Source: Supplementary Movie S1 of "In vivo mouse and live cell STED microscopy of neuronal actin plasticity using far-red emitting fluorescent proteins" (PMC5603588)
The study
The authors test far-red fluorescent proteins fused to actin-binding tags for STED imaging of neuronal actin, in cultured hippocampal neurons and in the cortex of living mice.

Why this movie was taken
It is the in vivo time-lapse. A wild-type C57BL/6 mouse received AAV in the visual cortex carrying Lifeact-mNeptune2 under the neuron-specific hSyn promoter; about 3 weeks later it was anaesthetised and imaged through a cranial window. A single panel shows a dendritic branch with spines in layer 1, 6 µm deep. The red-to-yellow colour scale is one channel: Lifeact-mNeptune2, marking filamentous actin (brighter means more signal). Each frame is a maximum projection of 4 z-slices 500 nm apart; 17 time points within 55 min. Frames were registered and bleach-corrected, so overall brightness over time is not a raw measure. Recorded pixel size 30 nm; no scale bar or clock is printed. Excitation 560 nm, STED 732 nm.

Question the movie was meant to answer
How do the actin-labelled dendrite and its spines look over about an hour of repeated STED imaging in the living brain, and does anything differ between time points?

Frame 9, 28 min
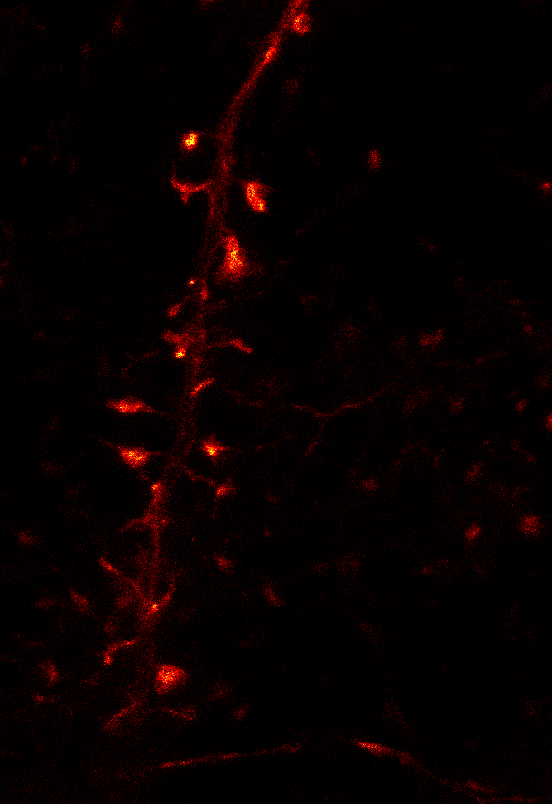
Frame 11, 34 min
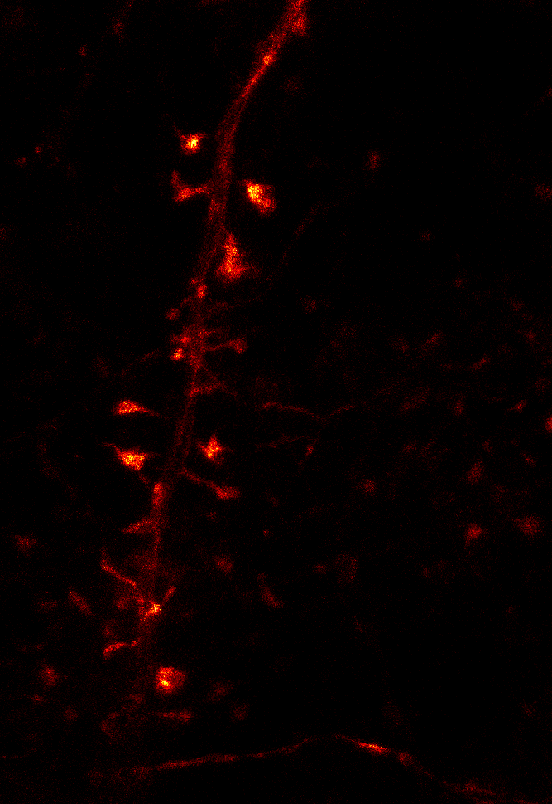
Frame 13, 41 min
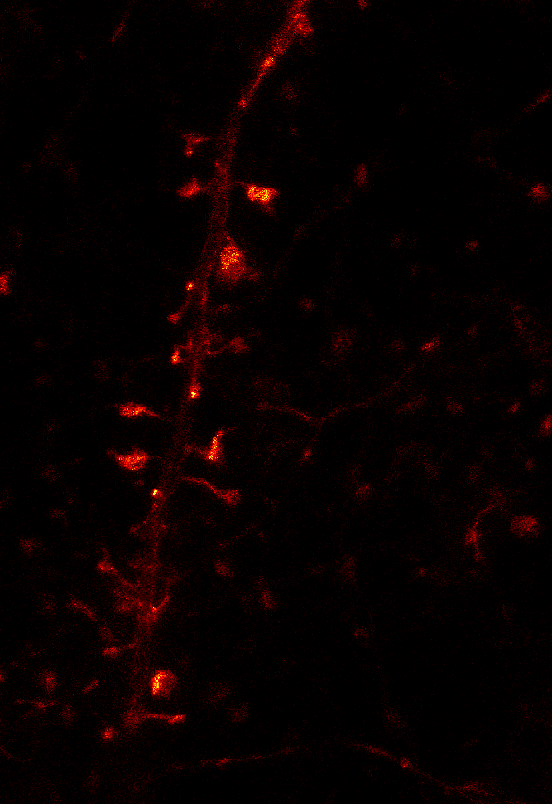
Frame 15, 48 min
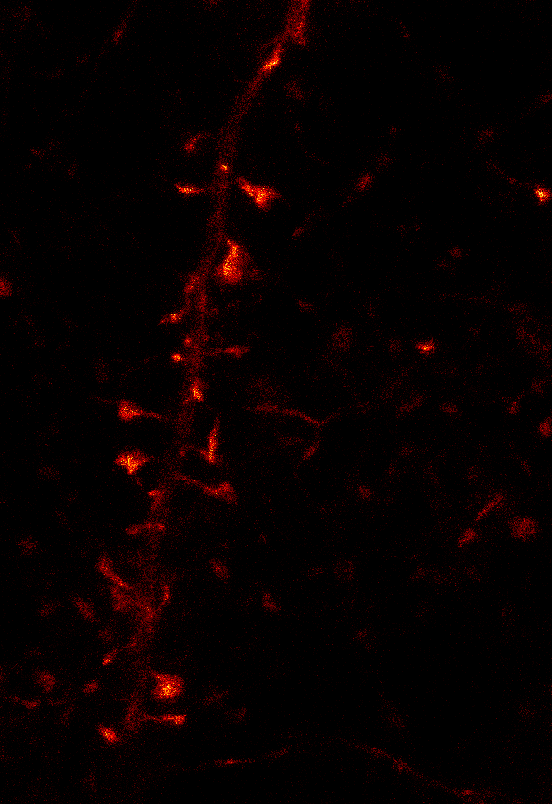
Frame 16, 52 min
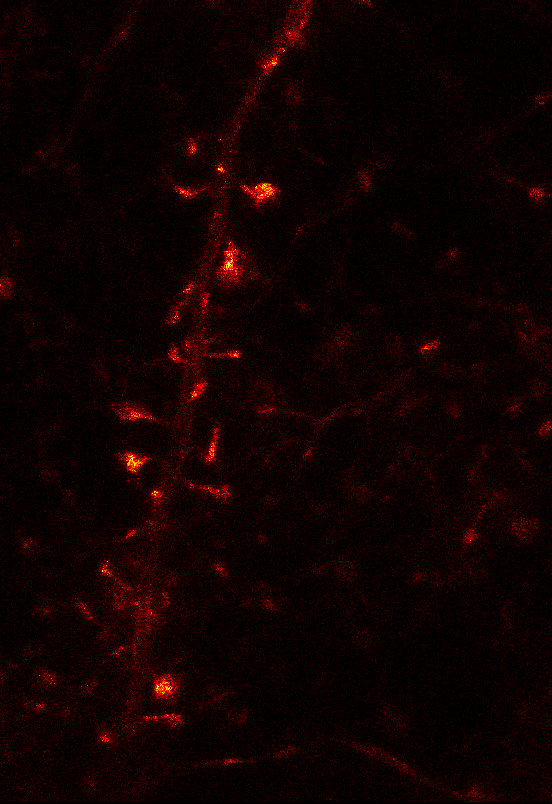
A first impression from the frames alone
A star-shaped head becomes a slim rod and then a club. The head is compact with short points until 34 min, bears a curved upward process at 38 min, is drawn out at 41 min, is a thin rod by 48 to 52 min and swells at its lower end by 55 min. This is the largest lasting shape change in the branch; most other heads return to an earlier form within minutes. The process at 38 min predates the depth shift at 41 min and points roughly along the later long axis, which fits directional actin assembly. A flat head turning edge-on could also give a rod.

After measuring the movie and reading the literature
One spine's actin star becomes a rod
In a living mouse's brain, the actin-rich head of one of seven measured dendritic spines sent out a thin process and changed within minutes from a compact star to a rod at least twice as long as wide, but the view through the tissue shifted at the same time, so real reshaping cannot be told apart from turning.

Spine heads are packed with actin and are expected to change shape within minutes. The question was whether this head did something unusual or only looked so because the imaging plane moved. The test that would decide, its shape in single z-slices or in 3D, cannot be run: only maximum projections are published.

The visible change is real. In 1 of 7 measured heads every frame from 41 to 55 min is longer and more elongated than every earlier frame; in 6 of 6 controls this is not so. From 28 to 34 min the head is compact with short points (0.51-0.62 um long, aspect 1.19-1.35). At 38 min a thin curved process stands above it, about four standard deviations over background. The head is then drawn out, reaching about 1.1 um at 48-52 min. A neighbour on the same scan lines does not stretch (0.98). The slimming is less sure: horizontal spread falls only to 0.88, and the club at 55 min is a single frame.

Several measurements speak against the first reading. The head was already a mild bar at 0-3 min, so the sequence is bar, star, longer rod. The rod starts as the view changes between 38 and 41 min. Its aspect ratio follows residual tissue shift over the film (rho 0.70) and within frames 1-12 (0.61), as it does in 2 of 6 controls within those frames. Signal is level at 41-45 min but about a quarter lower at 48-55 min, as if part of the head left the stack or actin was lost.

Ordinary remodelling remains the best account (about 0.45). The process precedes the view change, the rod continues from its base, and early frames with larger lateral shift show no extra length (141 against 137 nm, later 228). Yet their shift is in the opposite direction and is only a proxy for depth. A tilted head turning (0.28) or a different optical section (0.2) could give the same picture. Lifeact does not report assembly, so directional actin assembly is untested.

The paper states that spine morphology changed and prints these time points in Fig. 2c, where labels hide part of this head from t10, although the process at t12 and the later rod can be seen. It does not measure them. The nearest work opened describes lasting 1.3 um spine head protrusions after chemical LTP in culture; a review describes spinules lasting minutes, and in vivo STED shows dynamic heads. What is left as new is one unstimulated example in living cortex. The z-slices of frames 11-14 should be examined first.

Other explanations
1. Local turning of a flat or tilted head (about 0.28). For: signal level at first; a neck-like link to the shaft becomes visible at 38-48 min. Against: a disc as wide as the star (0.5-0.6 um) cannot project to 1.0-1.1 um unless its long axis was along z; horizontal spread barely falls (0.88); the 38-min process is not explained. Not excluded.
2. A different optical section of an unchanged irregular head (about 0.2). For: view change at 41 min, shape-shift correlation, later signal loss; shape-shift correlation within frames 1-12 also occurs in 2 of 6 controls (cupped head 0.64, topL 0.66), so it is not special to the target and shows that view affects apparent shape. Against: the process comes first; 0 of 6 controls lengthen lastingly. Lateral shift is only a proxy for depth.
3. A neighbouring neurite or spine entering the projection (about 0.05). For: dense labelled surroundings. Against: extension continuous with the head in five frames.
4. Scan motion, registration stretch, noise or threshold (about 0.02). Against: same-line neighbour 0.98; five frames; three thresholds.
5. Lifeact expression or light altering actin motility: would act through remodelling and is untestable here; the paper reports artefacts at high expression and no visible phototoxicity.

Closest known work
Nearest opened: PMC3656002. Filopodia-like spine head protrusions, mean 1.30 um, form over 20-40 min of chemical LTP in cultured hippocampal neurons, last to at least 40 min and often end in a swelling. Same: a lasting process from a spine head at this scale and time. Differs: stimulated culture. What is left as new: one unstimulated head in living cortex in which the whole bright actin body, not only a side process, becomes elongated, if it is not turning.
PMC9895827 (opened, a check, review): spinules lasting under 1 min to over 10 min, 0.5-1 um for the longer-lived, and F-actin/Rac1-driven spine head protrusions. Same kind of process; differs as above.
PMC8903838 (opened): in vivo STED of mouse visual cortex, spine heads highly dynamic over 30-120 min. Same tissue and method; differs in label (membrane, PSD95) and in measuring area.
PMC5603588 (opened, source): same movie, general statement only.
PMC10197143 (opened): in vivo 3D-STED of spines, a method that could separate turning from lengthening.
PMC5107894 (opened): periodic F-actin in spine necks; not this change.
Willig 2014, Nanoscopy of Filamentous Actin in Cortical Dendrites of a Living Mouse, is cited by the source but the search did not find it, so it was not read; it could contain similar cases.
PMC13590087 (not opened): fascin in spines.

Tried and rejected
Noise or threshold: three thresholds agree. Saturation: 21-69 fully yellow pixels per whole frame. Repeated frames: adjacent correlations 0.87-0.94, none identical. Scan-line or registration stretch: same-line neighbour unchanged. Uniform depth effect on all heads: 0 of 6 controls lengthen lastingly, but a head-specific one is not excluded. Pure lateral-shift effect: within frames 1-12 aspect ratio does follow shift (rho 0.61, p=0.03 at one threshold; 0.52, p=0.09 at the other), yet length does not rise in the most shifted early frames. Radial reach was discarded: its noise-dependent threshold caught neck and shaft early (870 nm at frame 4) and cut late frames short; taken at face value it does not show a clear lasting increase. The signal ratio to other heads in a check included a bad box ('round_bot') and is replaced by a check, where the target is 1.04 and 0.94 at 41-45 min and 0.81, 0.73, 0.74 at 48-55 min relative to four heads.

